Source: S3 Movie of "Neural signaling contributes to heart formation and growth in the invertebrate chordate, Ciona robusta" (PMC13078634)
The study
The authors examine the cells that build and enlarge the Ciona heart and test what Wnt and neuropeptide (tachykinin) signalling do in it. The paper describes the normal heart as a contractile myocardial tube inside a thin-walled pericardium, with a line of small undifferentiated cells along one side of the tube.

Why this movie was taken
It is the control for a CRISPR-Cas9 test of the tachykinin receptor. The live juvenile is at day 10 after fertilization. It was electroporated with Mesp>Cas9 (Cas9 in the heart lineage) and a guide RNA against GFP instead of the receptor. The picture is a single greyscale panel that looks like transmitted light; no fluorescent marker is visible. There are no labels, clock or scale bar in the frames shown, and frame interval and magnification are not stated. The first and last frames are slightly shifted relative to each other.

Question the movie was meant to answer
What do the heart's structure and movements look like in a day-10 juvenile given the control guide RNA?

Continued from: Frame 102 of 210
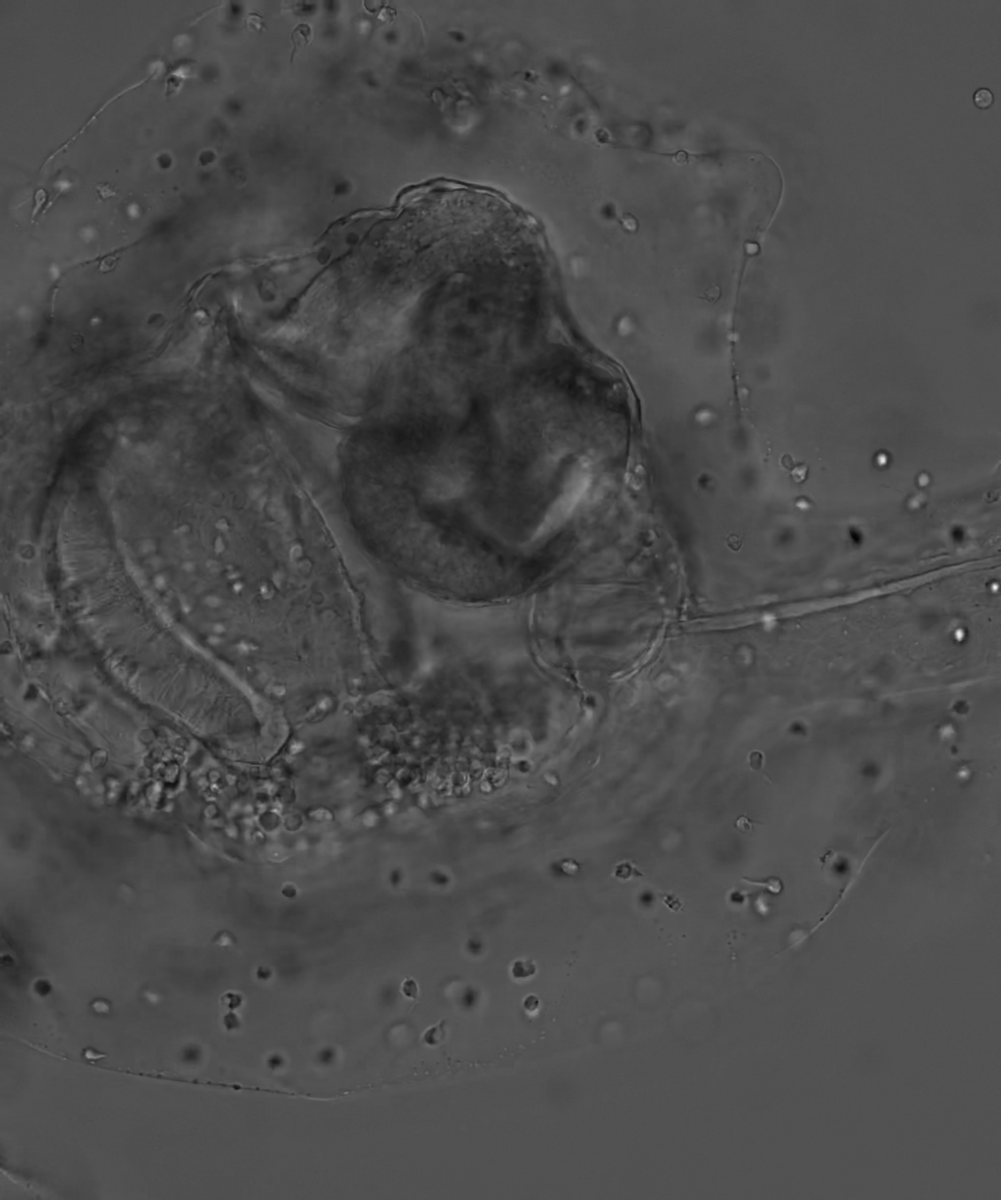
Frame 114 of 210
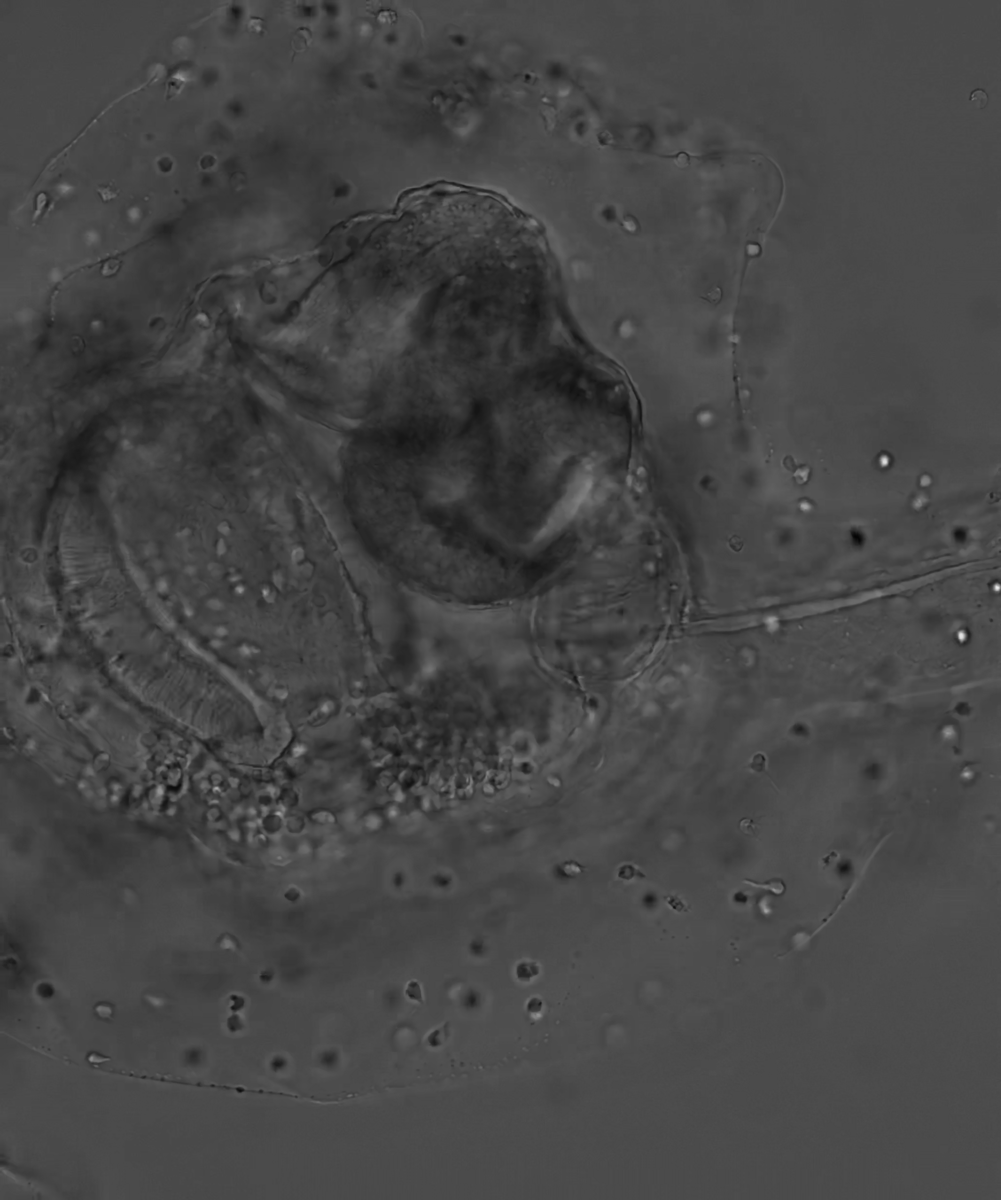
The heart continues to beat about once every five frames, and each contraction begins with pleating. The rounder form with a flat edge toward the stomach gives way to several fine, nearly parallel lines, then to the deep arc, then to the flat edge again; this cycle runs twice and a third pleated phase ends the interval. The pleats are probably formed as the thin myoepithelium shortens. In *Ciona* the myofibrils wind obliquely around the tube, so they could contribute to this pattern, but individual fibrils cannot be identified here. The sac's lower edge keeps its shape, so deformation remains confined to the tube.

A small body appears in the lower chamber for two frames, on the side away from the stomach, late in the interval. It could be a blood cell in the lumen or a cell in the pericardial space, and no continuous path shows flow.

In the tunic, a few cells change outline while staying near their positions, one looking more elongated. This suggests slow amoeboid shape change independent of the heartbeat, though slight focus drift could contribute.

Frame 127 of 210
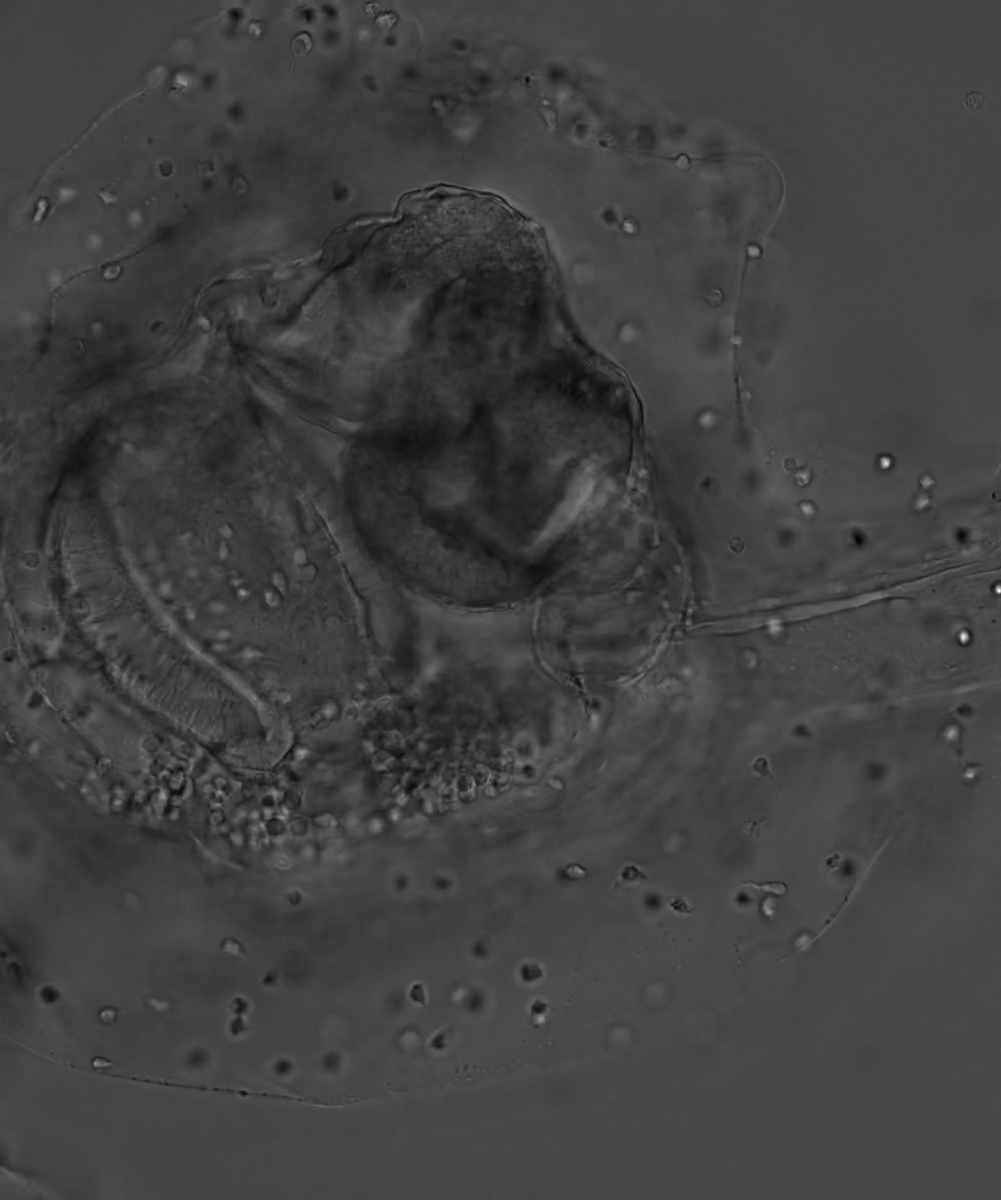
The heart keeps beating at about one contraction every five frames, and its wall changes shape without lasting change. Pleats give way to the deep arc and then to the flat-edged form two or three times over. The lower, gut-side pericardium holds its outline, with a narrow gap still separating it from the inner wall. Small round bodies show near the stomach end early and again late, and one or two others appear low in the chamber; they could be blood cells in the lumen or cells in the pericardial space, and no path links them.

Several tunic cells change outline: one below the stalk becomes more angular, and a neighbour turns star-shaped, while both stay nearly in place. Neighbouring tunic cells stay sharp, so amoeboid activity is now likelier than focus drift. These changes build up over two or three heartbeats, so the cells remodel more slowly than the myocardium and show no link to its rhythm.

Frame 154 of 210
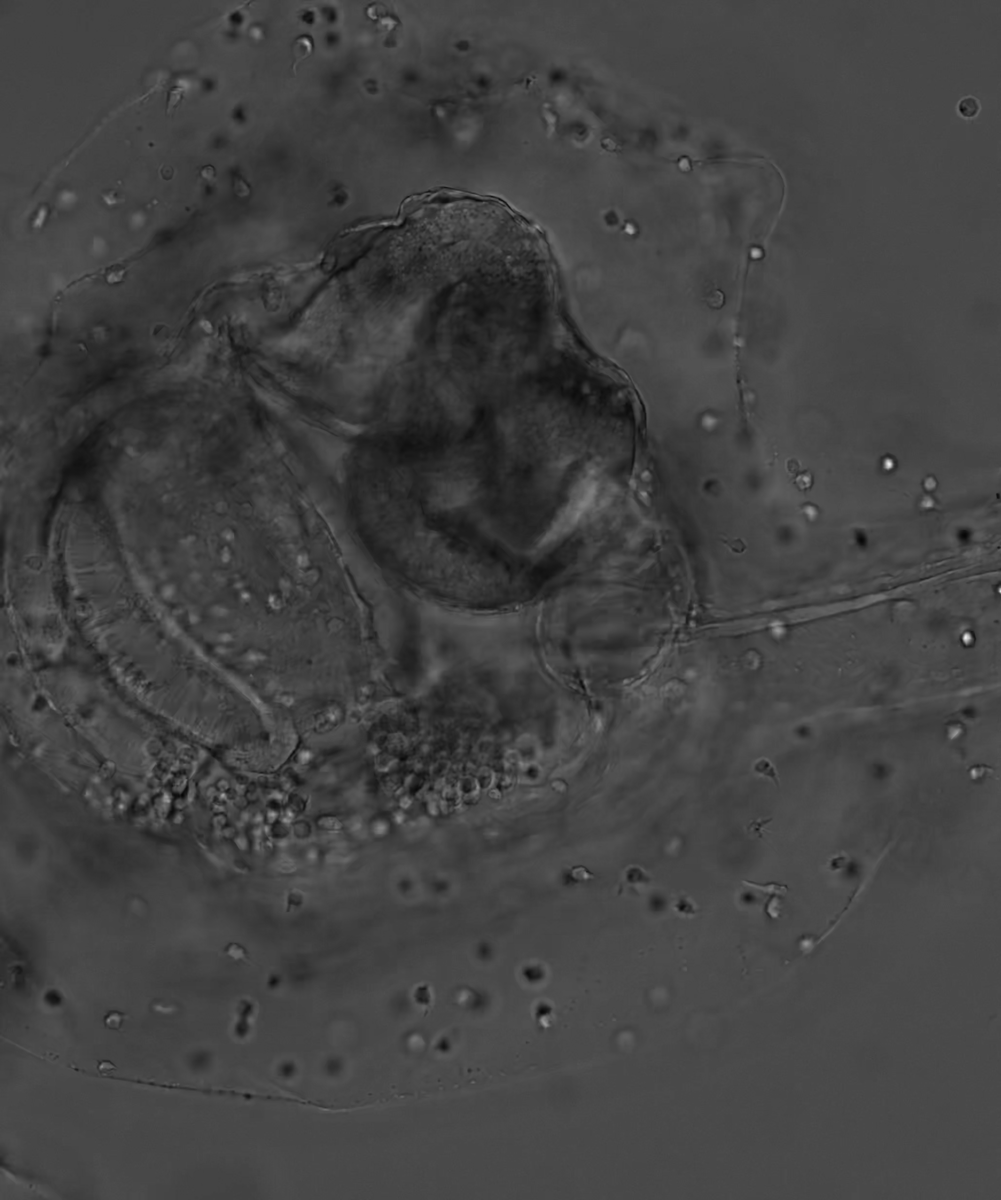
The heart keeps contracting and relaxing, but more slowly: a beat now takes about five and a half frames instead of the four and a half seen early on. In each beat pleats form, the deep arc appears, and the myocardium returns to the rounded form with a nearly flat edge toward the stomach. The regular return of this resting form argues against progressive dilation or collapse of the control heart, while the gut-side and lower pericardium keep their outline. The half away from the stomach still leads the stomach end, so the probable wave direction is unchanged.

Two or three small round bodies become clear on the stomach side of the chamber in the contracted phase of successive beats and blur between them. Their repeated return fits cells moved in and out of focus better than new cells passing each time, but blood and pericardial fluid cannot be told apart.

Tunic cells continue to remodel: the star-shaped cell below the stalk shows clearer arms, and its neighbour narrows toward its existing tail. These cells stay nearly in place, so they are probably reshaping protrusions rather than migrating far. The endostyle's striations fade as the clustered cells sharpen, so a slight focus shift may exaggerate some of these changes.

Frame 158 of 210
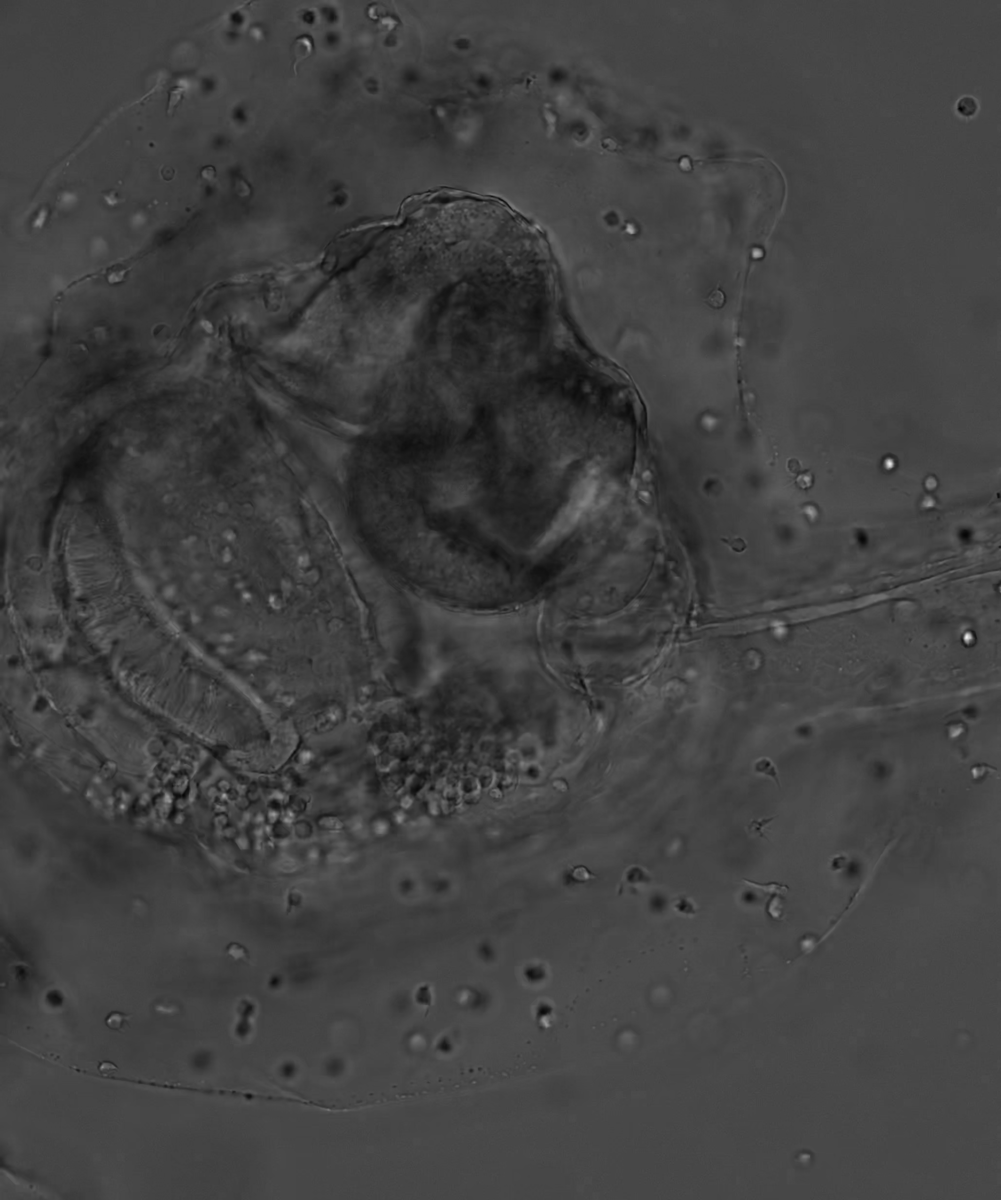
The heart passes through one contraction. The folds beside the stomach smooth out, pleats form across the chamber, and then a curved edge sweeps deep into it and starts back, leaving a smooth, rounded space at the stomach end and lines crossing the narrower part below. This is the arc phase of every beat, so it is not a new widening. Shortening of the part away from the stomach may be pushing blood into a still relaxed stomach-end stretch, as expected when the wave runs toward the stomach. Equally, the smooth space could be pericardial fluid exposed as the tube narrows, or a loop of tube moving into focus.

Two or three small bodies show in the smooth space midway and fade by the end, as in earlier contractions, so they show no flow direction.

The smooth space reaches beyond the line of the resting edge toward the stomach, supporting the idea that the sac extends up beside the gut. The lower pericardium stays put, and the tunic cells change little over this short interval.

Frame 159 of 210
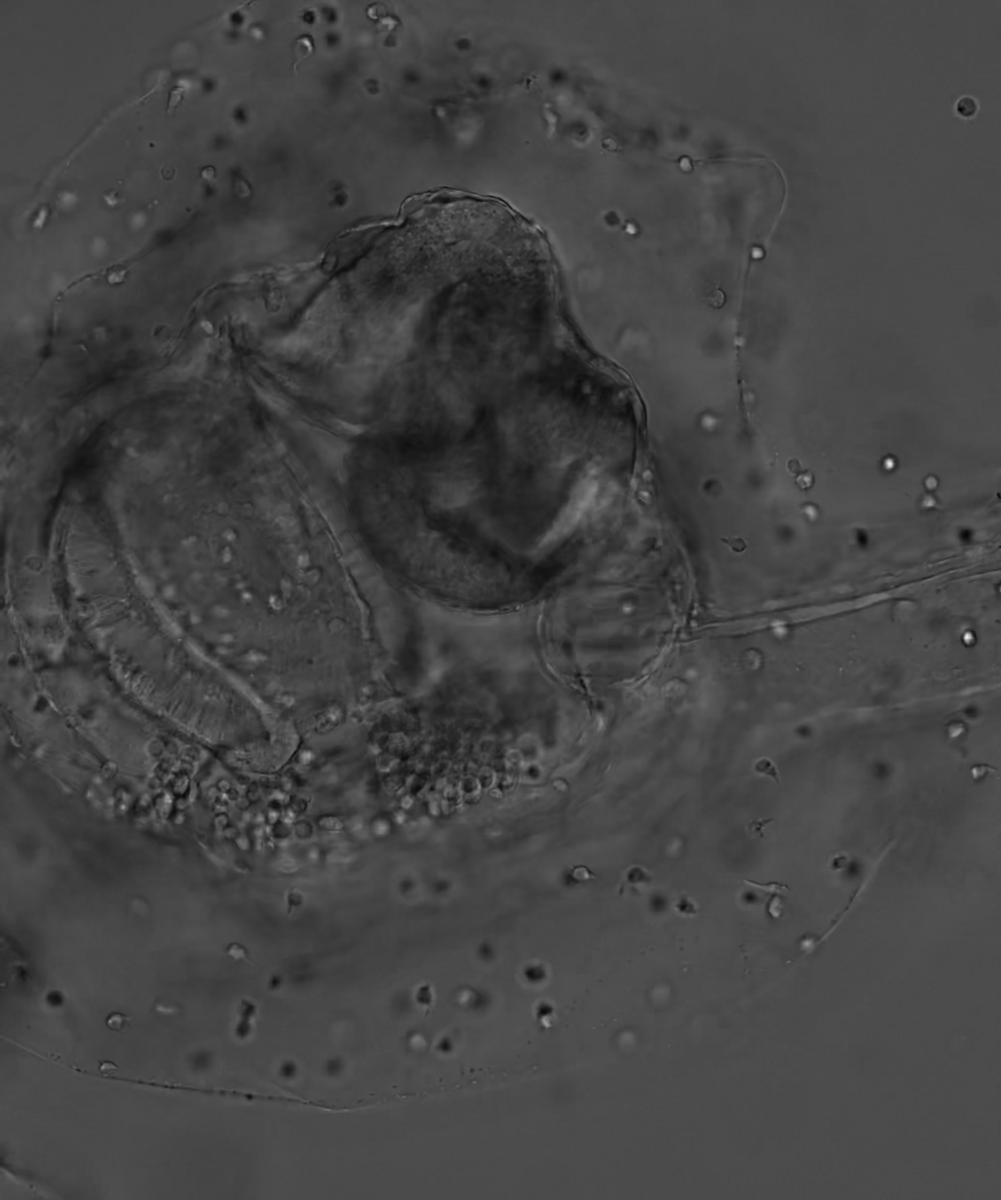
The arc phase is over one frame later, and the heart tube is relaxing. The curved edge has given way to the familiar rounded form, with a nearly flat edge toward the stomach, while folds now lie beyond that edge at the stomach end. Change at the stomach end thus follows change in the part below, as in earlier beats. Probably the contraction has moved on into the stomach-end stretch, or a loop of tube has swung out of focus; a single step cannot separate these.

A small bright body is now visible inside the chamber just below the flat edge. It could be a blood cell displaced as the tube changed shape, but it was not distinct before, so its path is unknown.

The gut-side double contour and lower pericardium stay in place, as do the clustered cells and tunic cells. The myocardium therefore changes shape substantially within one frame interval, about a fifth of a beat, much faster than the tunic cells remodel.

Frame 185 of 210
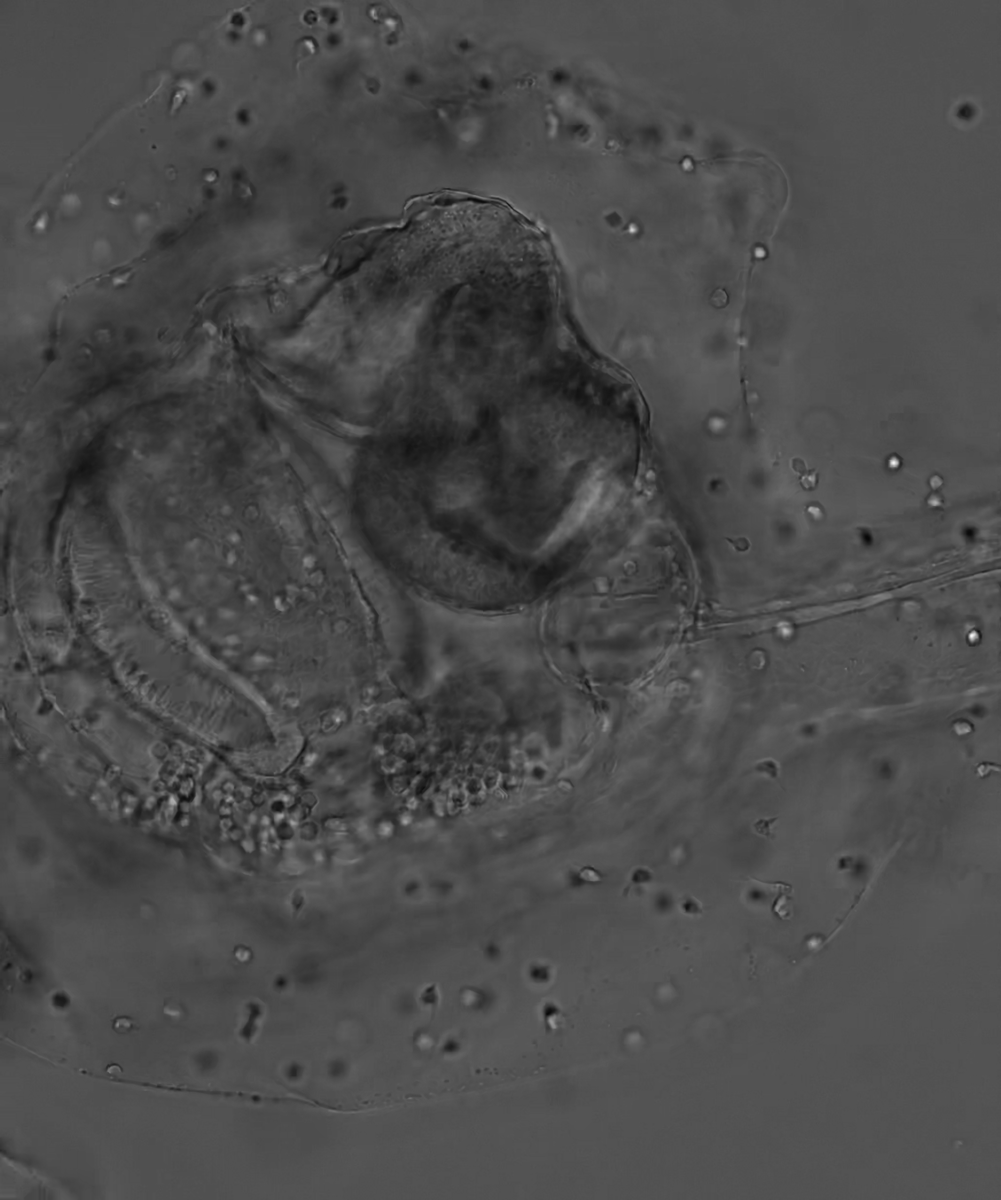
The heart stops for about ten frames, gives a single contraction, and stops again. After one ordinary beat the myocardium settles into the rounded, flat-edged form and stays almost still. Flicker along the endostyle and pharynx, probably ciliary beating, continues, so the arrest belongs to the heart. The single beat then takes about five frames: the lower rim and middle of the chamber change first, the deep arc follows, and the stomach end recovers last. Because this lone beat runs through the same order as the steady rhythm, the frames resolve individual beats, and the wave probably ran toward the stomach up to here. Coming after gradual slowing, the stops suggest that the pacemaker driving this direction is failing.

Three small dark-edged cells lie in an oblique row in the stomach-side space during the first contraction, and a similar row returns in the lone beat; during the stop, small bodies rest on the stomach side of the flat edge. They are therefore probably the same cells, held near one place and not swept through. They could be loose pericardial cells, since *Ciona* pericardium can hold blood cells and shed myocardial cells (PMC8166686), or blood cells in a stretch with little flow.

The pericardium's lower outline holds. Below the stalk, the star-shaped tunic cell becomes more compact while staying nearby, consistent with protrusions retracting.

